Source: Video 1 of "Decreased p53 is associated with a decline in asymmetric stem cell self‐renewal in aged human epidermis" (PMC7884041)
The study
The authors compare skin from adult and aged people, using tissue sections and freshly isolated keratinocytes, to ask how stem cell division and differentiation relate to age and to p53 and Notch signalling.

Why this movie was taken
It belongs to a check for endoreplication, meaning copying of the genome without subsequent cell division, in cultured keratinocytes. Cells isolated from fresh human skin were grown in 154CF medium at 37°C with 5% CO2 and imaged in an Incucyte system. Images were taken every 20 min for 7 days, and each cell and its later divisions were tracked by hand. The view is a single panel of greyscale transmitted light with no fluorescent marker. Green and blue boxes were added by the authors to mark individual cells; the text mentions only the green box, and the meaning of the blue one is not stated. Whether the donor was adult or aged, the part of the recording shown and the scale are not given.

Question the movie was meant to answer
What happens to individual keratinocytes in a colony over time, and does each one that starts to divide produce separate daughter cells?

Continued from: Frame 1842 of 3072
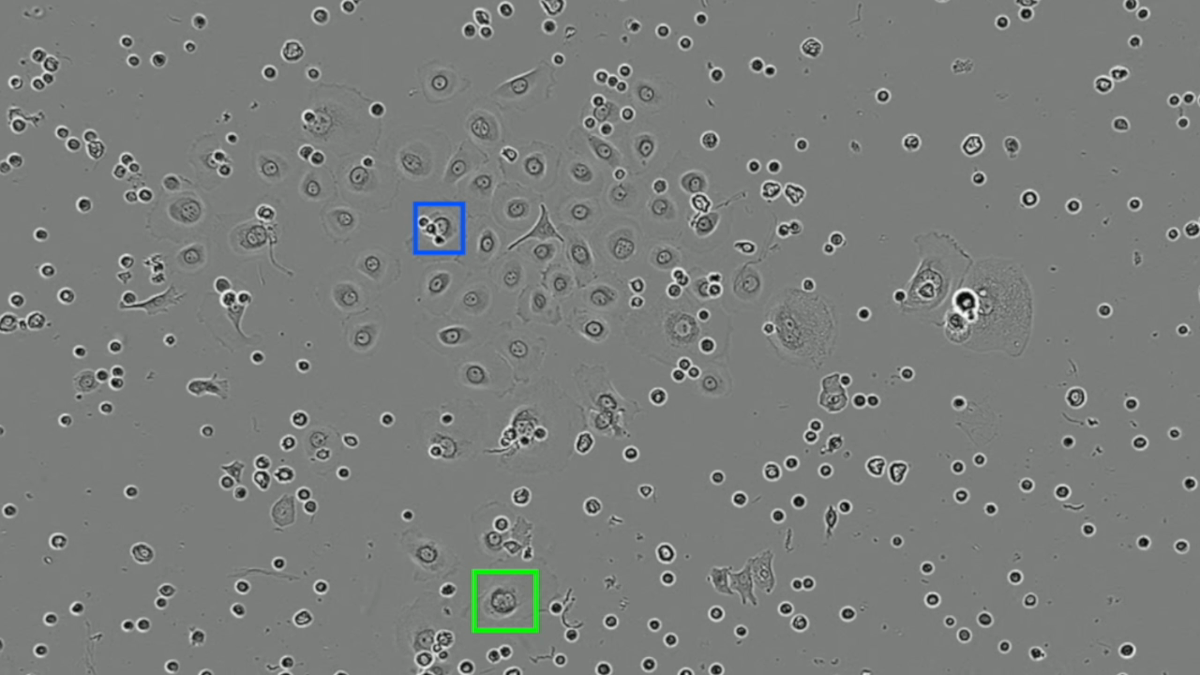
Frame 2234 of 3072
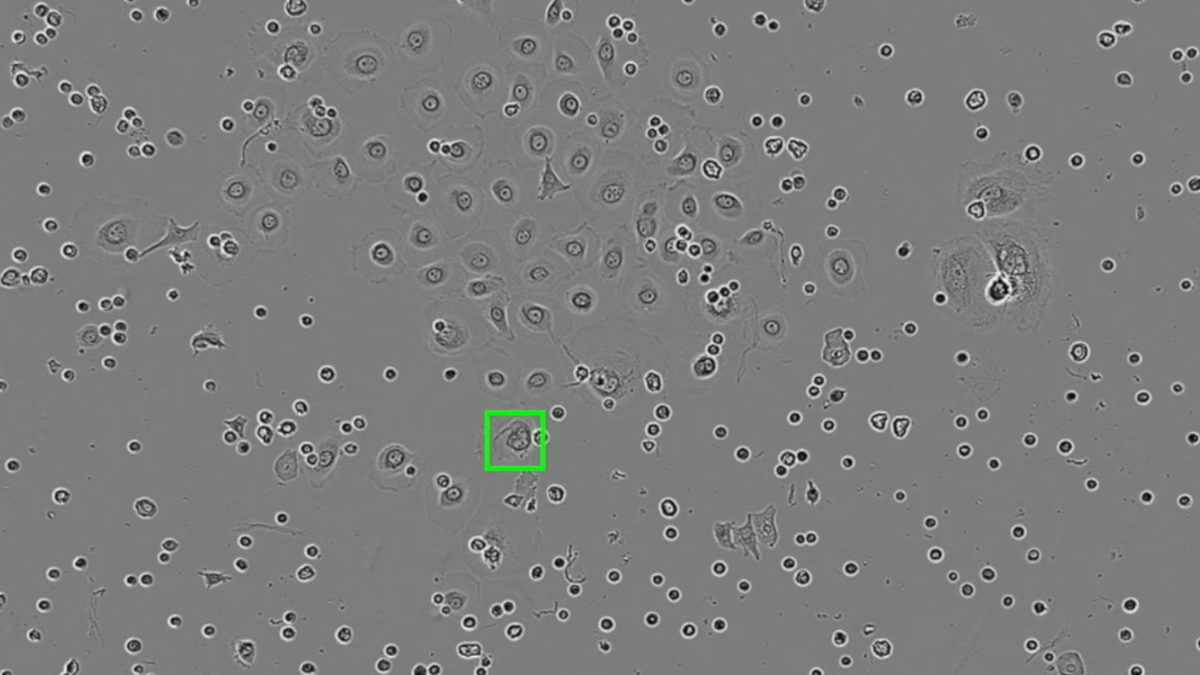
The second blue-boxed sister finally re-entered mitosis, much later than its sister did, and it divided. It stayed flat for most of the interval, then contracted into a bright sphere beside a new asterisk and blebbed. It then split into two flat cells with one nucleus each, which were boxed separately as they drew apart before the boxes were removed. Its interval since the first division was about 141 images, against 76 for its sister: roughly 47 h and 25 h at 20 min per image. Sister keratinocytes can therefore differ widely in cell-cycle length, so a long interphase need not mean permanent exit.

That caution applies to the green-boxed cell, which again shows no mitotic rounding. It crawled back toward the colony, beyond the whole-field shift, so it stays motile. Its nuclear region alternated between a smooth round outline, at times with a line across it, and a creased, irregular one, always with several nucleoli. Two nuclei remain likely but unproven.

Between the two, a tight pair of narrow bodies at the colony's lower edge separated into two small, single-nucleus cells, as expected after completed cytokinesis.

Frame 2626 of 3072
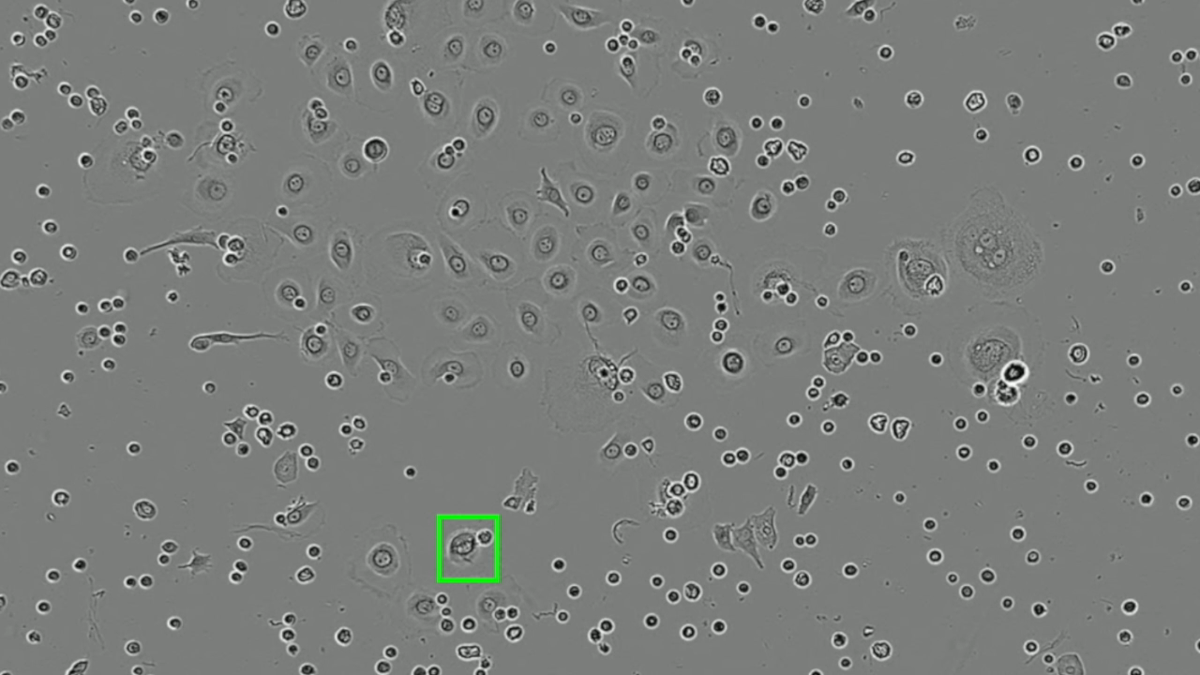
The green-boxed keratinocyte has crawled away from the colony again, steadily and without dividing. Its motility machinery therefore still works long after the failed cytokinesis. A round refractile body travels with it, shifting around its edge, so this is probably debris or a dead cell stuck to its surface rather than a daughter. Its nuclear region still contains several nucleoli, now with a darker, more compact outline and in some images a dark crease across it, but no mitotic rounding is seen. Arrest is increasingly plausible, although the blue-boxed sister's late division shows that slowness alone cannot prove it.

The two small cells that separated at the colony's lower edge moved further apart as independent, single-nucleus cells, supporting completed abscission.

Beyond the colony's right side, the clustered large cells have drawn apart. One of them, already large and present since the start, narrowed against a neighbour and then respread into a broad disc. It has not divided at any point, and its central region holds several nucleolus-like bodies, so it may be a differentiated or polyploid cell. Another large cell at the colony's lower edge retracted, leaving long processes, then spread again, consistent with reversible adhesion rather than lasting enlargement.

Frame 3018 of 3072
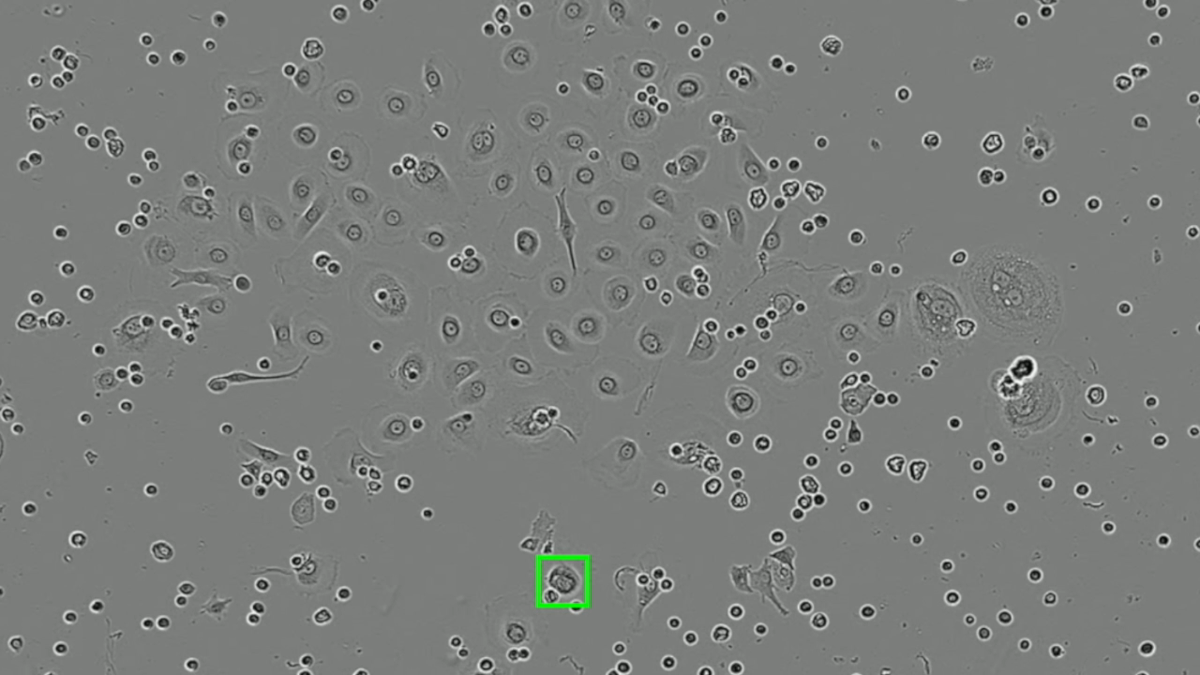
A keratinocyte with an unusually large nucleus has divided, while the green-boxed cell approaches the end of the recording still undivided. In the upper part of the colony, a broad cell with a large, many-nucleoled nucleus rounded into a sphere about 1.3 times the usual mitotic diameter, so roughly twice the volume. It stayed round for three images and then split into two flat cells, each with one nucleus. A large nucleus therefore does not by itself bar a keratinocyte from mitosis and cytokinesis. Its ploidy is unknown, so it may be polyploid or simply a large cell in G2. Ordinary-sized neighbours divided too.

The green-boxed cell's failed cytokinesis remains the only division attempt seen in it. It crept outward, then curved sideways and back toward the colony beyond the whole-field shift, on a wandering path. It is now compact, but its coarse nuclear region persists, so this is not clear mitotic rounding. A refractile body still clings to its edge. Its doubled genome therefore probably stays within one cell, reached through an aborted mitosis rather than a skipped one. Neither DNA content nor p53 is measured, and permanent arrest remains unproven.

The large cells to the right stayed spread without visible splitting. At the lower edge, one keratinocyte crawled outward, leaving a thin strand behind, while its broad neighbour retracted.

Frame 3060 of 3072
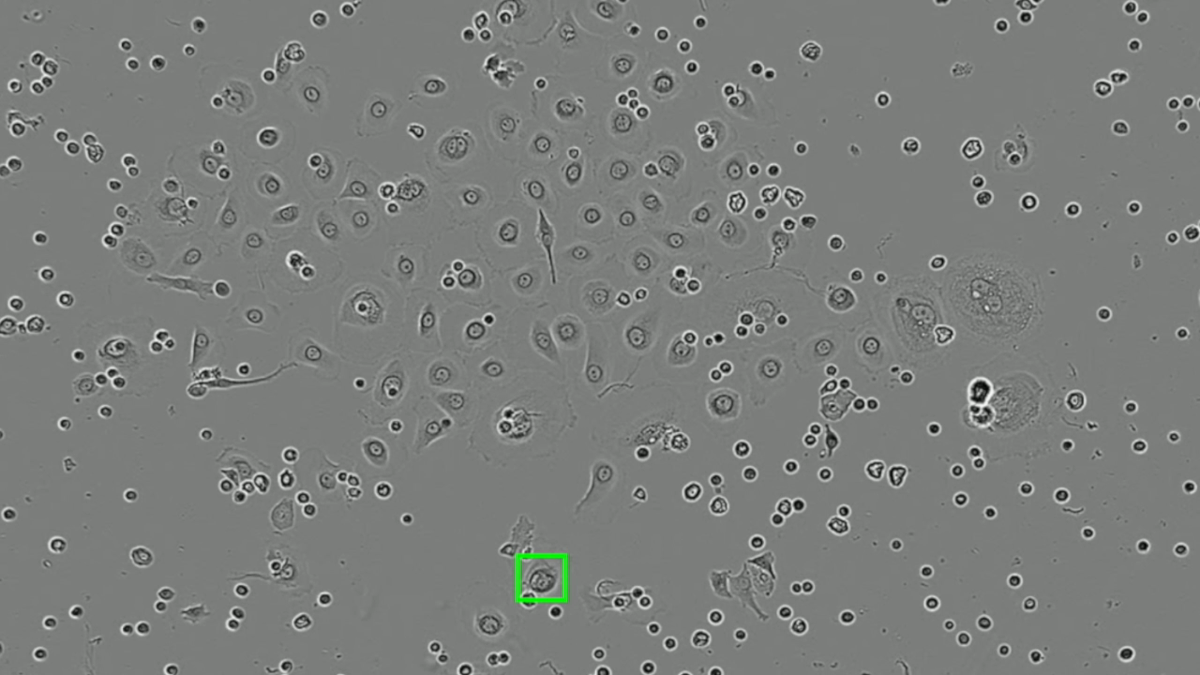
The green-boxed keratinocyte relaxes from its compact shape without dividing, which confirms that the contraction seen last time was not mitotic rounding. A thin cytoplasmic margin spreads around it again, and its oval nuclear region with several nucleoli stays visible throughout. It creeps only slightly toward the colony. With the recording almost over, the cell remains undivided after its failed cytokinesis, so its probably doubled genome stays in one cell, although permanent arrest is still unproven.

At the colony's top, a compact keratinocyte instead rounded into a dense sphere and then became a cluster of lumpy bodies. This is probably blebbing during cytokinesis, as in earlier divisions, though death is not excluded until daughters respread.

At the lower edge, the large cell that had retracted spread again into a broad, ruffled disc. Its outlying neighbour narrowed, dragging a thin tail, then swung that tail around, consistent with cytoskeletal repolarisation and adhesion turnover during migration.

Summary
Human keratinocytes in this colony crawl, round up for mitosis, pinch apart and respread, so about thirty cells at frame 1 become a larger, looser colony by frame 3060. The file holds 210 distinct images, each repeated for about 15 frames. If every image is a 20-min time point, the film covers about 70 h rather than 7 days; mitosis then lasts about an hour and one cycle about 25 h, as expected for these cells (PMC10935907). Both marked cells divided within the first 3 h. The blue-boxed cell gave two separate daughters. The green-boxed cell formed two joined bodies, then within about 100 min reverted to one cell with two abutting nuclei, probably because cytokinesis failed before abscission. One blue-boxed daughter divided again near frame 1219 (about 28 h), and its daughters had separated by 1233. Its sister rounded shortly before frame 2186 and had split into two by about 2200 (about 50 h). Neighbours kept dividing throughout. The green-boxed cell left the colony by frame 1653 and wandered, but showed no further mitotic rounding through frame 3060. Its doubled genome is inferred, not measured.

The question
The movie answers this largely for the marked cells. Most divisions we could follow ended in separate daughters, but not every cell that started to divide did so. The green-boxed cell rounded and furrowed, yet was one binucleate cell from about frame 103. A boundary between its two nuclei recurs to at least frame 1261, and it is still undivided at 3060. The blue-boxed lineage is the contrast: its first division, the one at frames 1189–1233 and the one at 2149–2221 all ended in separate, single-nucleus daughters. This fits genome doubling through aborted mitosis rather than skipped mitosis. DNA content, late nuclear number and permanent arrest remain unresolved, and one tracked failure cannot give a frequency or an effect of age.

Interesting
1. Sister keratinocytes re-entered mitosis at very different times, about 76 and 141 images after their shared division (roughly 25 and 47 h at 20 min per image). They may have inherited different levels of cell-cycle regulators, or their surroundings may differ, since one was covered in debris. I am confident about the difference but not its cause, as this is one pair. Tracking many sister pairs with FUCCI and p21 reporters would test this.

2. The green-boxed cell kept migrating after failing to divide, reversing direction several times (frames 1261–3060), and stayed undivided for about 207 images (roughly 69 h). Failed cytokinesis may block cycling while sparing motility. I am confident about the motility but not about arrest, since the slow sister still divided and evidence for arrest after failed cytokinesis is mixed (PMC5287111, PMC554097). Live DNA and membrane labels, then p53, p21 and EdU staining with and without p53 knockdown, would separate arrest, slow cycling and further DNA replication.

3. A keratinocyte with a large, many-nucleoled nucleus rounded into a sphere of roughly twice the usual mitotic volume and split into two single-nucleus cells (frames 2857–2917). It may be a polyploid cell that can still divide, in contrast to the green-boxed cell, or just an enlarged one. I am confident about the division but not the ploidy. A live DNA label with chromosome counts would decide.

